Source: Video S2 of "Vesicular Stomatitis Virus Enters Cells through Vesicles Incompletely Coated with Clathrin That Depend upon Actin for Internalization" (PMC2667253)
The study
The authors use live spinning disc confocal microscopy of single particles of vesicular stomatitis virus (VSV), a bullet-shaped virus of about 180 × 70 nm, on cultured BSC-1 cells, to examine how the virus and the cell's clathrin machinery behave during infection.

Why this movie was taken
It is part of the basic description in cells without inhibitor. It is a zoomed view of the bottom surface of one BSC-1 cell, the same cell as in Video S1. Single panel, three channels overlaid: VSV labelled with Alexa Fluor 647 (blue), clathrin light chain fused to tomato, tom-LCa (red), and the σ2 subunit of the adaptor AP-2 fused to eGFP (green). Overlapping red and green look yellow or orange. Virus particles of interest are circled during the movie. The printed clock runs from 00:00:00 to 00:11:27 (h:min:s), about 3 s per frame over 230 frames; playback is about 10 times real time. Scale not stated.

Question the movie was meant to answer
What do individual virus particles do over time, and how do the AP-2 and clathrin signals at their positions behave?

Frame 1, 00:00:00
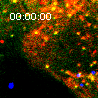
At the bottom surface of this BSC-1 cell, the endocytic machinery is already assembled at many sites, and a few VSV particles lie within reach of it. AP-2 normally binds PIP2 and cargo tails at the plasma membrane and recruits clathrin. The lattice curves into a pit, dynamin cuts the neck, and the coat is stripped off; in other work on these cells virus-free pits took about 35 s and VSV-bearing ones about 75 s [PMC2947997]. VSV is known to enter by clathrin-mediated endocytosis and then fuse from acidified endosomes, yet its 180 nm length exceeds most coated vesicles. The movie asks whether a coat forms around each particle, how AP-2 and clathrin rise and fall there, and whether the virus then moves inward.

Compact spots carrying both σ2 and tom-LCa are probably coated pits. Spots with clathrin but little σ2, and the denser clathrin haze deeper in the cell, probably include endosomal or Golgi-associated coats. Three bright virions lie near the cell margin: one overlaps clathrin and AP-2, while two have little coat signal of their own. A fourth sits on bare glass beyond the edge, and a very faint virus signal further inside is near noise. One frame cannot separate capture from chance overlap, or surface-bound from internalized virus.

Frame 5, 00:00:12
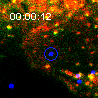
A new VSV particle has reached the cell, apparently from the medium: it is absent inside the margin at 9 s and sharply present at 12 s, circled, with no AP-2 or clathrin spot above background. Diffusion into the space beside the membrane probably explains so sudden an arrival, though a particle entering the focal plane would look alike. Nothing yet shows receptor binding or coat recruitment.

The uncoated virion nearest the margin creeps toward its coat-associated neighbour, while that neighbour and the virion on glass barely move, so stage drift is not the cause. It may be diffusing on the membrane. The faint inner signal, which I called near noise, shifts steadily cell-inward over successive frames and so is probably a real, dim particle.

Coat turnover continues without virus: one AP-2/clathrin spot brightens from near background, probably a growing pit, while another loses σ2 within about 6 s. A dimming haze suggests focus may contribute.

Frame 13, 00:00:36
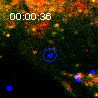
The circled VSV particle now behaves like a captured virion: it holds almost the same position for 24 s, whereas a free particle would diffuse away between frames. It has probably bound the cell surface, but neither AP-2 nor clathrin rises at its site, so attachment has not triggered immediate coat assembly. Its slight shift is no larger than that of the virion on glass, so it need not mean surface diffusion.

Pits keep forming elsewhere: deeper in the cell, one AP-2/clathrin spot emerges around 21–24 s, brightens by 27 s and persists, while a clathrin-rich spot near the margin disappears by 27 s. Several coats and the clathrin haze fade together between 33 and 36 s, suggesting a focus change rather than synchronous uncoating.

At the margin, the uncoated virion has closed on its coated neighbour until their signals touch. The faint particle has moved toward the cell edge, so the inward drift I described was not sustained.

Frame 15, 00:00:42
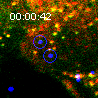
A second VSV particle has reached the cell. It is absent at 36 s, sharply present and circled at 39 s, and nearly in place at 42 s, which suggests capture, although 3 s is too short to prove binding. The faint particle is still separately visible at 39 s, so it is not the source. Neither circled virion has a discrete AP-2/clathrin spot, and the first has now gone 30 s without one.

A coat does appear beside the first virion, with clathrin evident at 39 s and σ2 stronger at 42 s. It is clearly offset from the virus, and its white look comes from overlap with the drawn circle. It is probably an independent pit.

Many coats and the clathrin haze recover together, supporting the earlier focus dip, so stronger σ2 at the coated margin virion need not mean recruitment. Against that recovery, a small AP-2/clathrin spot just cell-inward of that virion dims between 39 and 42 s, but its signal has fluctuated since 30 s, so uncoating cannot be concluded.

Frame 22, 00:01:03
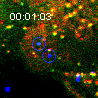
Both circled VSV particles now behave as captured virions still waiting for a coat. The second has stayed with the cell for 24 s, which supports the binding I could not claim at 42 s, and the first has gone about 50 s. Their tint flickers from frame to frame, but neither gains a lasting AP-2 or clathrin spot.

The coat beside the first virion persists, still offset. Two other coats near the pair do not: one goes between 48 and 54 s, the other by about 60 s, consistent with scission and uncoating or abortive disassembly. No virion leaves with them, so they were not carrying these particles. Deeper in the cell, an AP-2-rich spot gains clathrin relative to σ2 by 63 s, probably a maturing pit.

The virion on glass slides sideways while the margin virions hold, so it is loosely attached and, contrary to my earlier use of it, a poor reference for drift.

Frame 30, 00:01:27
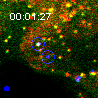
The cell has begun assembling a clathrin coat at the second captured VSV particle, the one that arrived at 39 s. Weak AP-2 is there by 63 s, clathrin joins by 66 s, and both strengthen through 87 s at the virus's own position, so this virion waited only about 24 s. It had crept along the membrane since arrival but hardly moves once the coat appears, as if the pit now anchors it. The first virion, close by and now bound for 75 s, gains no lasting coat, which argues against a focus shift. The difference suggests a local nucleation event, either triggered by bound virus or by chance beneath it. The virion has not moved inward, so uptake is not shown.

Virus-free pits continue to turn over: the coat that sat offset from the first virion is lost by 69 s and an AP-2-rich spot deeper in the cell vanishes between 75 and 78 s, consistent with scission and uncoating, while others grow nearby.

At the margin, the touching virions reorient around each other and the bright coat signal there is lost by 66 s, although both remain. Clathrin overlaps them again later, so that earlier overlap was not clearly productive capture.

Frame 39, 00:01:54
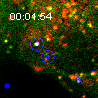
The coat at the second captured VSV particle is being held, and its clathrin probably still increases a little: σ2 and tom-LCa stay strong at the virus's position throughout, now about 50 s after they first appeared. AP-2 and clathrin have therefore not been lost, so uncoating has not occurred. The virion and coat shift together only slightly, which is weak evidence for physical linkage and not for inward transport. The slow pace fits a long particle: in other work on these cells, pits holding VSV took about 75 s against 35 s for virus-free ones [PMC2947997].

Several virus-free pits finish meanwhile. Two coats beyond the first virion lose σ2 and then clathrin, and both are gone by about 111 s. Two deeper coats lose much of their σ2 but keep clathrin between 108 and 114 s, consistent with AP-2 remaining near the membrane as coated vesicles start to leave, though a focus change could contribute.

The first virion gains only a small clathrin-rich spot beside it from about 105 s, offset and not yet capture. Among the touching margin virions, the outer one now carries clathrin more consistently.

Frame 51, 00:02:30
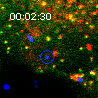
The cell has probably completed clathrin-mediated uptake of the second VSV particle. Its AP-2 and tom-LCa persist through 132 s. At 135 s AP-2 is already gone while clathrin remains, and by 138 s clathrin has gone too while the virus stays. AP-2 leaving first suits a coated vesicle that has left the plasma membrane just before its clathrin is stripped. Neighbouring pits keep their signal, so a focus change does not explain the loss. The coat lasted about 70–75 s, as expected for scission followed by uncoating. Abortive disassembly could look similar, but by 150 s the virion has jumped sideways and appears elongated, probably blurred by motion. After nearly two minutes almost in place, this suggests that a freed vesicle has been picked up by a motor, although the path runs roughly along the margin, not clearly inward.

The first virion, more than two minutes after arrival, still lacks a lasting coat; the clathrin patch near it is offset. A virion further along the margin comes to overlap an adjacent AP-2/clathrin spot, possibly capture. A mobile, AP-2-poor clathrin body brightens deeper in the cell, probably an endosomal or Golgi-derived carrier.

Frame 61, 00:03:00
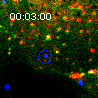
The cell is now carrying the second VSV particle inward, which makes completed uptake much more likely. After losing its coat, the virion travels from near the margin deep into the cell within about 30 s, with quick runs (147–153 s, 165–171 s) separated by a near-stationary stretch and almost no backtracking. Diffusion rarely gives such a persistent path, so its endosome or vesicle is probably riding microtubules, perhaps with dynein. My remark that its path was not clearly inward no longer holds. It keeps no AP-2 or clathrin spot, as expected after uncoating; fusion cannot be judged here.

The first virion, 168 s after arrival, stays in place with only flickering overlap, so its neighbour's entry was a local event. The margin virion separates from its clathrin cluster, so that overlap was not productive capture. The virion further along the margin stays on AP-2 and clathrin, which strengthens possible capture there.

A virus-free AP-2/clathrin site that appeared inward of the first virion by 141 s is still growing, already as long as many pits live here.

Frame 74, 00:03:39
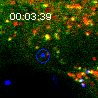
The first VSV particle is still waiting for a lasting coat almost three and a half minutes after arrival. Since 186 s a small clathrin spot with little σ2 has touched it, but it sits on different sides from frame to frame. That suits a mobile endosomal carrier passing by better than a pit growing beneath the virus.

The second virion, deep in the cell, is at the limit of the imaged area from 171 s, is last seen there at 189 s and is gone by 192 s. It has probably left the field, so its disappearance does not show fusion.

At the margin, the touching virions separate into two, and both overlap clathrin from about 198 s, the inner one with some σ2 too. This may be capture, but that crowded area has misled before. The virion further along shifts partly off its coat between 213 and 219 s, which weakens my capture reading, though early departure is possible.

A broken virus streak outside the cell at 219 s is probably a free particle diffusing during the scan. Deeper in the cell, the virus-free AP-2/clathrin site present since 141 s stays bright, longer than a typical pit, so it may be a flat plaque or successive pits. A small pit beside it grows from about 198 s.

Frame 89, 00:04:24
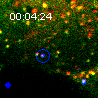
The cell may at last be starting a coat at the first VSV particle, about 230–240 s after it arrived. Clathrin overlaps the virus itself at 240 s, and clathrin with σ2 that becomes steady from about 252 s remains there through 264 s instead of circling around it. The overlap is still dim, and the clathrin at 240 s could be the passing carrier, so this is probable nucleation, not established capture. A separate AP-2/clathrin spot grows beside it from about 249 s, clearly offset.

The virion further along the margin stays on its coat through 237 s and vanishes by 240 s, leaving clathrin nearby. Uptake and departure from focus is possible, as is detachment. A faint virus signal slightly inward is already visible separately by 231–237 s, so it is another particle. Of the touching pair, the inner virion has kept clathrin and AP-2 for about a minute while the outer has little, which strengthens capture of the inner one.

The bright virus-free site present since 141 s fades between 237 and 255 s after about 100 s, and the small pit beside it goes too, after about a minute. An AP-2-rich site appears by 228 s, gains slight clathrin by 258 s, then disappears, probably an abortive pit.

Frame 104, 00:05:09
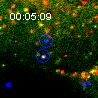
The cell is now building a coat at the first VSV particle. Clathrin and σ2 strengthen at the virus's own position from 279 s and hold through 309 s, so the dim overlap first seen at 240 s was probably real nucleation. This virion waited about 230–240 s, the second only about 24 s, which suggests bound virions wait variable times for a local nucleation event; in other work on these cells the wait was likewise broad, 130 ± 125 s [PMC2947997]. The offset pit beside it fades meanwhile, so the coat gain is not a general focus effect.

A third VSV particle reaches the cell at 282 s, absent one frame earlier, and holds nearly still for 27 s, probably bound. A clathrin-rich, σ2-poor spot touches it at first but then separates, so this is not capture.

At the margin, the inner virion loses its AP-2 and most clathrin between 273 and 288 s, about 80–90 s after coat signal appeared. The pair then swings side by side and separates. Scission and uncoating would fit, but neither virion moves inward, so uptake is uncertain.

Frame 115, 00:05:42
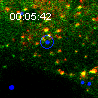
The cell has very probably internalized the first VSV particle, repeating the second particle's sequence. Its clathrin and σ2 are still clear at 315 s and nearly gone by 321 s, declining together, while the virus and neighbouring coats remain visible, which argues against a focus change. Counted from steady σ2 at 252 s or the first clathrin at 240 s, this coat lasted about 65–80 s, close to the second particle's 70–75 s. Scission and uncoating would explain the abrupt loss. The virion then moves cell-inward between 321 and 336 s, away from its long-held site, as a freed vesicle would. It is missing there at 339 s, when a virus signal appears deep in the cell. This could be the same particle on a rapid motor run, but the 3 s gap leaves its identity unproven.

The third virion stays nearly still without its own coat; AP-2/clathrin spots beside it are offset. The margin virions remain outside and drift apart, further weakening the uptake reading there. A virus-free pit just inward of the third virion gains AP-2 and clathrin from about 321 s, probably a growing coat.

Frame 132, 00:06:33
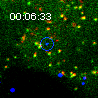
The third VSV particle is still waiting for a coat, about 110 s after it reached the cell. It stays nearly in place, its small displacement matched by the virion on glass, and no lasting AP-2 or clathrin builds on it. An AP-2/clathrin cluster brightens beside it by 393 s, but is offset. The virion looks dimmer at 393 s; with no coat sequence before it, this does not indicate uptake.

Many sharp AP-2 spots appear together between 342 and 354 s. So synchronous a gain points to focus settling nearer the membrane, not a burst of pit assembly.

A new bright virus particle appears beside the margin pair by 354 s, holds until 378 s, then moves along the margin, looking stretched at 384 s, and by 387 s abuts a coat. That coat was already there, so the virus did not induce it. Loosely tethered surface diffusion is likely. The pair keeps pivoting, with only flickering clathrin on one virion.

A large virus-free margin coat fades by 393 s. The deep virus signal seen from 339 s is absent by 351 s, possibly through that focus change, so whether it was the first particle remains unresolved.

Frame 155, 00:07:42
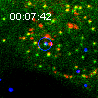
The cell is probably starting a coat at the third VSV particle, roughly 155 s after it arrived. The virion holds its place, without its own coat through 426 s; a weak σ2 signal that stays from 438 s is probably the start, and some clathrin overlaps by 462 s. This wait falls between those of the other two, in keeping with chance local nucleation. A large clathrin-rich, σ2-poor body touches it, crosses over it at about 453 s and sits on its other side by 459 s, so it is probably a passing endosomal carrier. Several such bodies brighten deeper in the cell, where a small focus rise could contribute.

The bright margin virion leaves its coat at about 411 s and probably crosses the cell: a similarly bright particle lies near the third virion from 414 to 426 s, overlapping an existing AP-2/clathrin spot only briefly, then moves deep into the cell by 432 s and is gone after 438 s. It never gains a coat of its own, so fast movement on the outer surface or in the space beside it is as likely as transport inside. Of the margin pair, one shifts cell-inward with variable clathrin, away from its former partner; uptake is unproven. Another virus appears deeper by 459 s, origin unknown.

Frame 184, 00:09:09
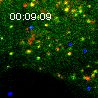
The cell has very probably internalized the third VSV particle, repeating the first two sequences. AP-2 and clathrin build at the virus by 468–477 s, stay strong through 504 s, then decline together and are gone by 519 s, while the virus and many other AP-2/clathrin spots persist. From the start at about 438 s, that is roughly 80 s, at the upper end of the earlier coats, and fits scission and uncoating. The bare particle moves little until about 528 s, then jiggles and shifts slightly through 543 s. At 546 s it has left, and a similar virus signal lies deeper in the cell, probably the same particle after a rapid motor run. The clathrin-rich body stayed against this virion through much of the coat's life, changing sides, and is lost by 516 s, as a mobile carrier could be.

The inner margin virion keeps some clathrin through 492 s, loses it by 504 s, then travels well inward by 519 s before slowing. This strengthens the uptake I had called unproven, although without a clear AP-2 phase, surface transport remains possible. The virus first seen at 459 s stays put, uncoated, probably bound.

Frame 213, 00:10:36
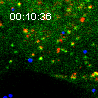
The cell is probably holding the internalized third VSV particle in an early endosome and carrying it deeper. From 564 to 594 s the deep virion and a clathrin-rich, σ2-poor body stay in contact while both shift inward. The virus travels further by 636 s, again beside clathrin. AP-2 is largely confined to the plasma membrane, so this is probably endosomal clathrin, not a new pit. Two separate vesicles meeting remains possible, and fusion cannot be judged.

The former inner margin virion advances inward more slowly, with pauses and a reversal around 594 s, and no lasting coat. This fits intermittent transport, though its uptake remains unproven.

A fourth VSV particle reaches the cell between 549 and 564 s and stays nearby for 72 s with small excursions, probably bound. The AP-2/clathrin spots near it are offset. The virus first seen at 462 s still holds its place uncoated, consistent with variable waits. The remaining margin virion slides along the edge, uncoated.

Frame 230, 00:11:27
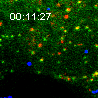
The cell ends the movie carrying virus inward while other virions still wait at the surface. The former inner margin virion moves steadily deeper from 636 to 687 s. Small clathrin-rich, σ2-poor spots flank it at 645–660 s but do not follow it. This directed path strengthens motor-driven endosomal transport, though I never saw a clear coat sequence for its uptake. The third virion stays beside clathrin through 660 s, reaches the limit of the imaged area by 666 s and is lost by 669 s, probably because it left the field; fusion cannot be inferred.

A virus-free, clathrin-rich cluster brightens by 645 s, breaks into separate bodies by 660 s and disperses by 678 s, probably endosomal or Golgi-derived membranes moving or leaving focus. A row of AP-2-bearing spots appears by 669 s and persists, probably new pits.

Two stationary virions remain uncoated, one drifting slightly edgeward. Another virus arrives by 654 s and comes to touch the margin virion. Across the movie, three virions waited about 24, 155 and 230–240 s, then gained coats lasting roughly 65–80 s before moving inward, so binding alone did not trigger immediate coat assembly.

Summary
The BSC-1 cell takes up VSV by assembling AP-2 and clathrin at bound particles, then moving the virus inward. AP-2 is known to link membrane and cargo to clathrin; dynamin cuts the pit free and the coat is stripped. In other work on these cells, VSV is too long for a full coat, and actin assembly finishes the uptake [PMC2947997]; neither is visible here.

Three virions arrived at 12 s, 39 s and 282 s, and each stayed near its landing site without a coat for about 230–240, 24 and 155 s. The later arrival of the first two was therefore coated first. AP-2 and clathrin built up at each virus, lasted roughly 65–80 s, and disappeared by 138 s (second), 321 s (first) and 519 s (third) while the virus remained, as expected for scission and uncoating. The second virion ran deep into the cell from 147 to 171 s and then left the imaged area. The first moved inward by 336 s, and the third probably reached a deeper position by 546 s, most simply by motor transport. Virus-free pits formed and vanished throughout. Other virions stayed bound, slid along the margin or never gained a lasting coat.

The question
The movie answers it clearly for the sequence at three particles and partly for what follows. Individual virions bind, wait, gain AP-2 and clathrin nearly together, lose both within about 6–15 s, then move inward. At the second particle AP-2 was gone one frame (3 s) before clathrin, as expected if the vesicle left the membrane before uncoating; at the other two they fell together. The key frames are 57–60 s (two bound, uncoated virions), 63–132 s (first coat to form), 135–138 s (AP-2 loss, then clathrin loss) and 147–171 s (inward run); 240–336 s and 438–546 s repeat the sequence. Neighbouring coats persisted through each loss, which argues against a focus change, and in the same study's dynasore movie, where dynamin is inhibited, coats stay with the circled virions for about 10 min. Scission, acidification and fusion are not seen directly, tracking gaps leave the later identity of the first and third virions uncertain, and three events cannot show whether virus triggers its coat.

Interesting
1. Bound virions waited from about 24 to 240 s, the extremes being close neighbours, and some stayed uncoated. Other work on these cells reports 130 ± 125 s before capture and about 75 s for the coat [PMC2947997], so the spread here is ordinary. Either local pit nucleation is by chance, or a virion must first engage enough receptors. I am confident of the variation, not its cause. Compare waiting times with nucleation rates at virus-free membrane, and vary receptor availability.

2. Clathrin-rich, σ2-poor bodies repeatedly touched virions, and one moved with the third virion at 564–594 s. It may be an early endosome carrying clathrin; the earlier contacts may be chance. Moderate confidence for the later contact, low for the others. Label Rab5 or EEA1 and test whether contacts exceed randomised positions.

3. Two virions moved far without a clear coat sequence: a margin virion went well inward after 504 s with clathrin but no clear AP-2 phase, and a bright uncoated one probably crossed the cell at 411–438 s. They could have entered with an undetected coat or by another route, or be moving on the outer surface. Low confidence. A pH-sensitive virus label or a brief acid wash would show whether they were inside; AP-2 depletion would test the route.

